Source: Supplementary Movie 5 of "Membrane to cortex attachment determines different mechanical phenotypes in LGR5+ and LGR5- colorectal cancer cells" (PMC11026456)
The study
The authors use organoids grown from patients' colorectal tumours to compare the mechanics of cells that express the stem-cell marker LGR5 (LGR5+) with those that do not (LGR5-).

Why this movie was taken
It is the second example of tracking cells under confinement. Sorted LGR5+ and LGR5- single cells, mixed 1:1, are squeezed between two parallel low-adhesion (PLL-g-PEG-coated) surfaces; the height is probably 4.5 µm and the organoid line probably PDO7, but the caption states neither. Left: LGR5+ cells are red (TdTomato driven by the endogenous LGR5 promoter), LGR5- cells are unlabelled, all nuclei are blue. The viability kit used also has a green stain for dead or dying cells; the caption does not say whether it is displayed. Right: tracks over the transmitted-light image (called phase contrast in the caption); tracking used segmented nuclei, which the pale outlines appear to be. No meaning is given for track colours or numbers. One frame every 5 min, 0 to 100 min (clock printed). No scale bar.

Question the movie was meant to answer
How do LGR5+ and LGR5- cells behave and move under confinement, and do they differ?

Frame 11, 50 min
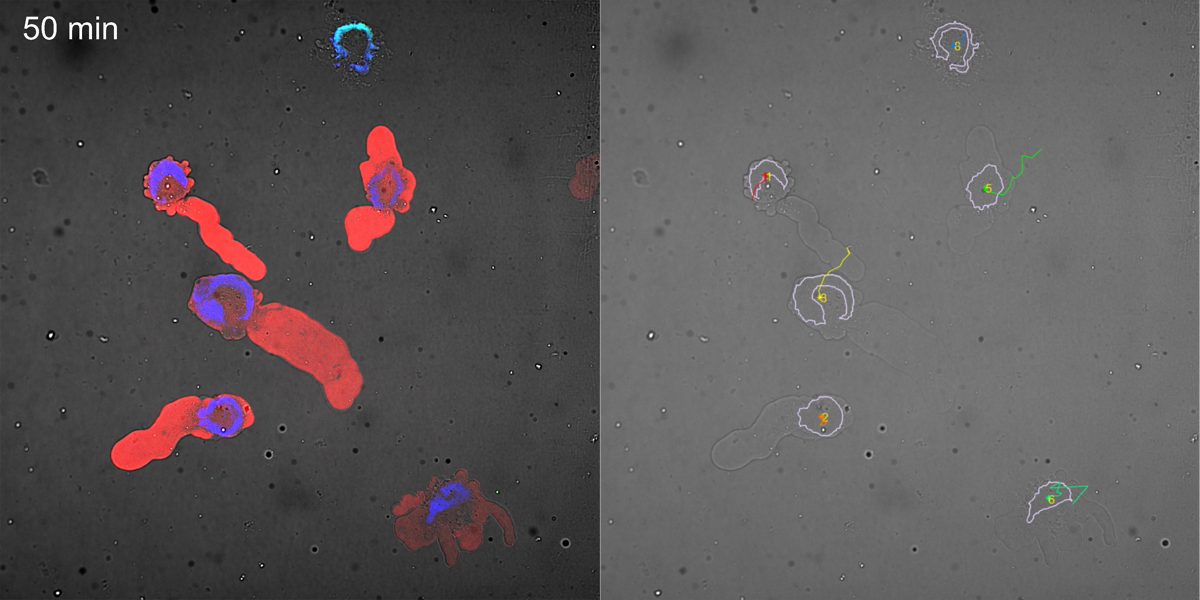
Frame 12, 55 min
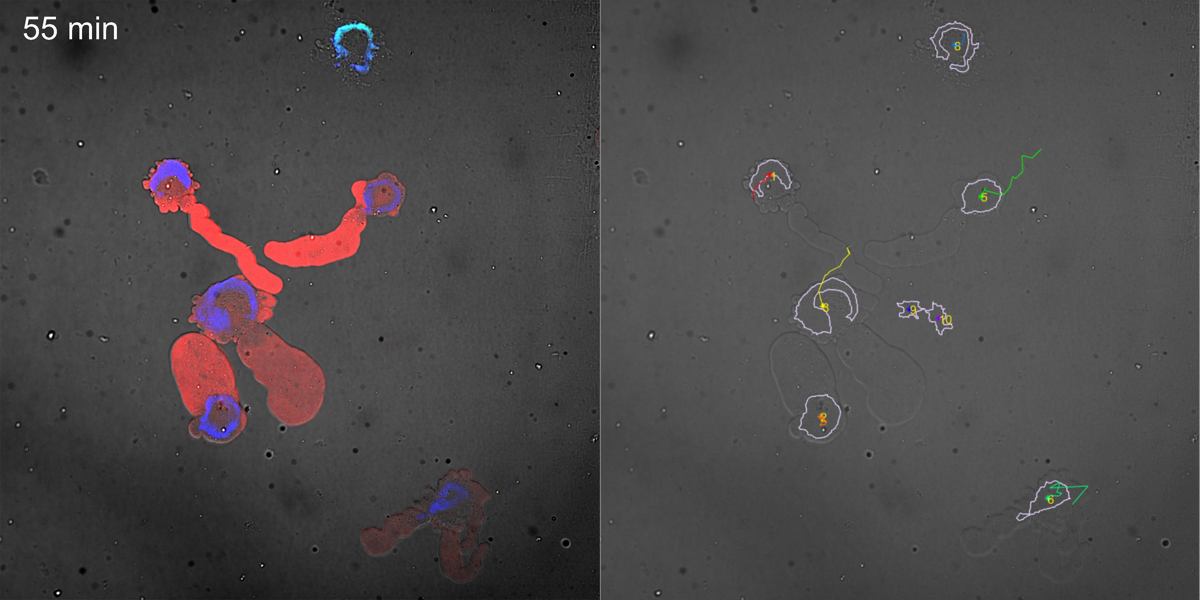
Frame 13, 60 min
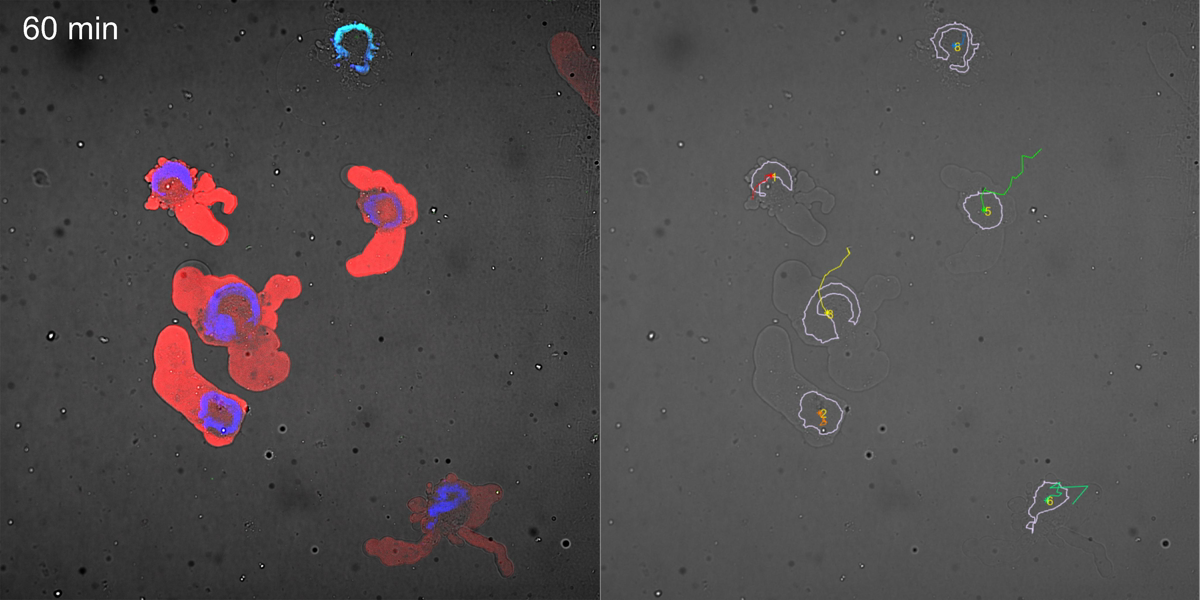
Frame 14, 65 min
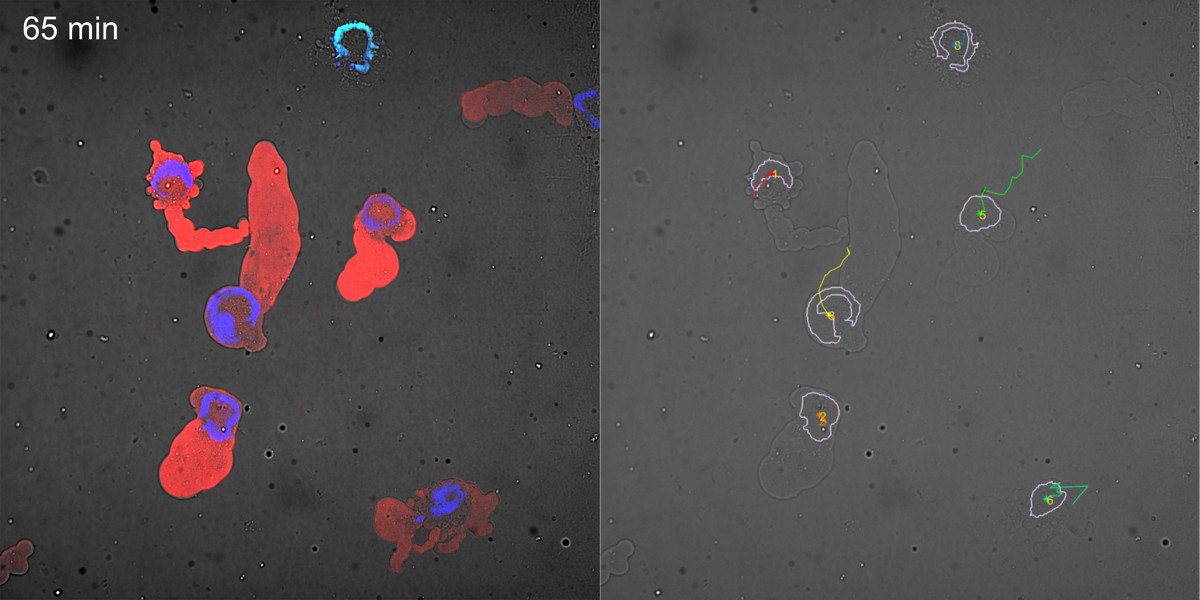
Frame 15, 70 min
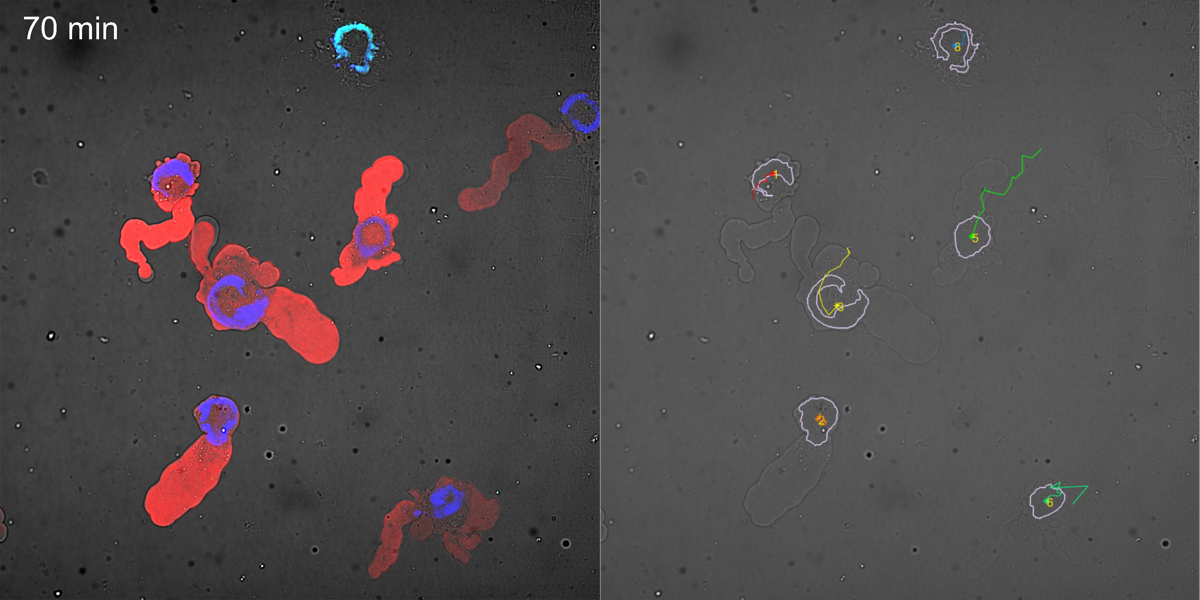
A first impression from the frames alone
A cell keeps one heading while its large blebs point in many directions, often behind it. Seen: the nucleus drifts about four of its own widths along a fairly straight path. The largest protrusion meanwhile points sideways, forward and backward. From 70 to 90 min, and again at 100 min, it lies mostly on the side opposite to the net drift. Established: stable-bleb migration is usually described with the large bleb leading. Inference: the visible front may not set direction here. The memory could lie in the body, for example a persistent contractile rear or nucleus-organelle axis, or the bleb could act as a trailing counterweight. Back-and-forth recoil that conserves the cell centroid should not by itself give sustained net travel at low Reynolds number, so some rectifying friction is needed.

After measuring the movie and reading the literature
Cell keeps going after its bleb swings behind
One of three travelling tumour cells whose bleb could be measured kept its course while its large bleb, ahead of the nucleus in 13 of the first 14 pictures, lay behind or to the side in six of the last seven, but one picture every five minutes is too slow to show what was steering it.

What could not be tested comes first: with 5 min between frames and no myosin, actin or tracer signal, the cause of this cell's direction is open. The claim kept is a description of one event in one of three travelling cells measured.

Squeezed between low-adhesion surfaces, many cells push out one large bleb, and in the usual account it leads. The first reader saw an LGR5+ cell hold its course while its bleb pointed elsewhere, and suggested that the body remembers the direction.

The journey is real. Background specks shift by 0.7 px at most. The nuclear body travels 176 px net along a 238 px path, straighter than 20,000 random-heading simulations, and the whole-cell centroid travels too, so recoil of the nucleus is not enough. By Movie 4's scale this is about 65 µm in 100 min.

The bleb description needs narrowing. For the first 65 min the largest protrusion is ahead in 13 of 14 frames; from 70 min in one of seven. The stated rear frames are there, though 90 min is mostly sideways and two frames also carry a forward protrusion. The reader's window leaves out most of the forward-led phase. The switch (p = 0.002) was tested post hoc.

What drives the late phase stays undecided. For a missed forward bleb: a full front-to-rear reversal fits inside one interval, published confined cells form and retract blebs in under a minute, and the other two travellers lead with their protrusions, cell 12 in 6/6 frames and Movie 4's cell in 17/21. Against it: bleb heading hardly predicts the next step (r = 0.15), forward steps average about 10 px from a leading bleb and about 8 px from a trailing one, and a constant drift term remains. The largest steps start with a leading bleb no more often than expected.

Shared flow is a real rival: several neighbours move the same general way, and cell 12 steps with cell 5 (r = 0.80, five steps). Yet cell 1 moves the other way and a dead cell, possibly stuck, stays still.

No other movie shows trailing-bleb travel, but only one offered a fair test. The source paper plots shapes and nuclear speed, not bleb direction, in what I opened; Supplementary Fig. 3 was read only as a legend. The nearest papers report leading blebs or rear-contractile monocytes. This is a modest lead that needs imaging every few seconds in many cells.

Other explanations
1. Persistent body or contractile-rear axis sets direction (about 20%). For: steady heading (130, 136, 149 degrees by thirds), constant drift term, near-equal forward steps with bleb ahead or behind. Against: bleb ahead in 13/14 early frames, ahead in the other two travellers, and two of the six steps that start with the bleb behind show no advance (-4 and 0 px); no cytoskeletal label; n = 1. 2. Local flow or gap-height gradient (about 20%). For: cells 5, 12 and the top cell move left and down, cell 3 mostly down; cells 12 and 5 step together (r = 0.80, only 5 steps). Against: cell 1 moves the other way (+22,-22), cell 2 stays put, the dead top cell stays within about 2 px while cell 12 moves about 125 px, other step correlations -0.33 to 0.19. The dead cell may be stuck, so flow is not excluded. 3. Nucleus recoil alone (about 3%): the whole-cell centroid drifts. 4. Stage drift or segmentation error (about 2%); frame 19 needed a manual cut where cell 1's bleb touches. The rest is undecided.

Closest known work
Nearest: PMC9053814 (opened): confined melanoma cells classed as leader-mobile, leader-non-mobile and no-leader, largest bleb isolated per frame; cells move in the direction of the leader bleb, and blebs can form and retract in under a minute, which supports undersampling at 5 min. PMC4522647 (opened): about 40% of confined non-adherent melanoma cells migrate in the direction of a very large leader bleb; same geometry and bleb shape, but stable and leading. PMC4328143 (opened): stable-bleb cells, persistent motion by retrograde cortical flow and friction; non-motile on PEG-passivated surfaces; contrasts a stable front with transient blebs. PMC11068741 (opened): monocyte movement in channels correlates with myosin contraction at the rear rather than leader blebs, the nearest support for a body-set direction, but channel-guided, VCAM-1-coated, small blebs at the front. Seen only as abstracts: PMC8253594, PMC13364714, PMC7588466, PMC5863766. What is left as new: one cell whose dominant bleb lies mostly behind for about 30 min of continued travel; I found no such case in the passages read.

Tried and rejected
Bleb direction against next or same body step: indecisive (all frames p = 0.10 and 0.05; frames 10-21 p = 0.09 and 0.19). 'Largest steps follow a forward bleb': dropped, 4/5 against 3.5/5 expected. Cells that barely travel, as a repeat test: Movie 11 middle cell is behind in 11/15 frames over 16 px net, Movie 11 top 7/15 over 34 px, Movie 3 right 8/21 over 37 px, Movie 3 left 11/21 over 6 px, Movie 3 top 4/21 behind and 10/21 ahead over 21 px, main cell 2 6/21 over 7 px. Rear counts there are not support: net travel is too small to define a heading, recoil could give the same, and some Movie 11 masks lose the bleb. Cell 3 travels about 80 px but touches cell 2; its bleb direction was not measured. First cell 12 segmentation failed, redone from frame 16.

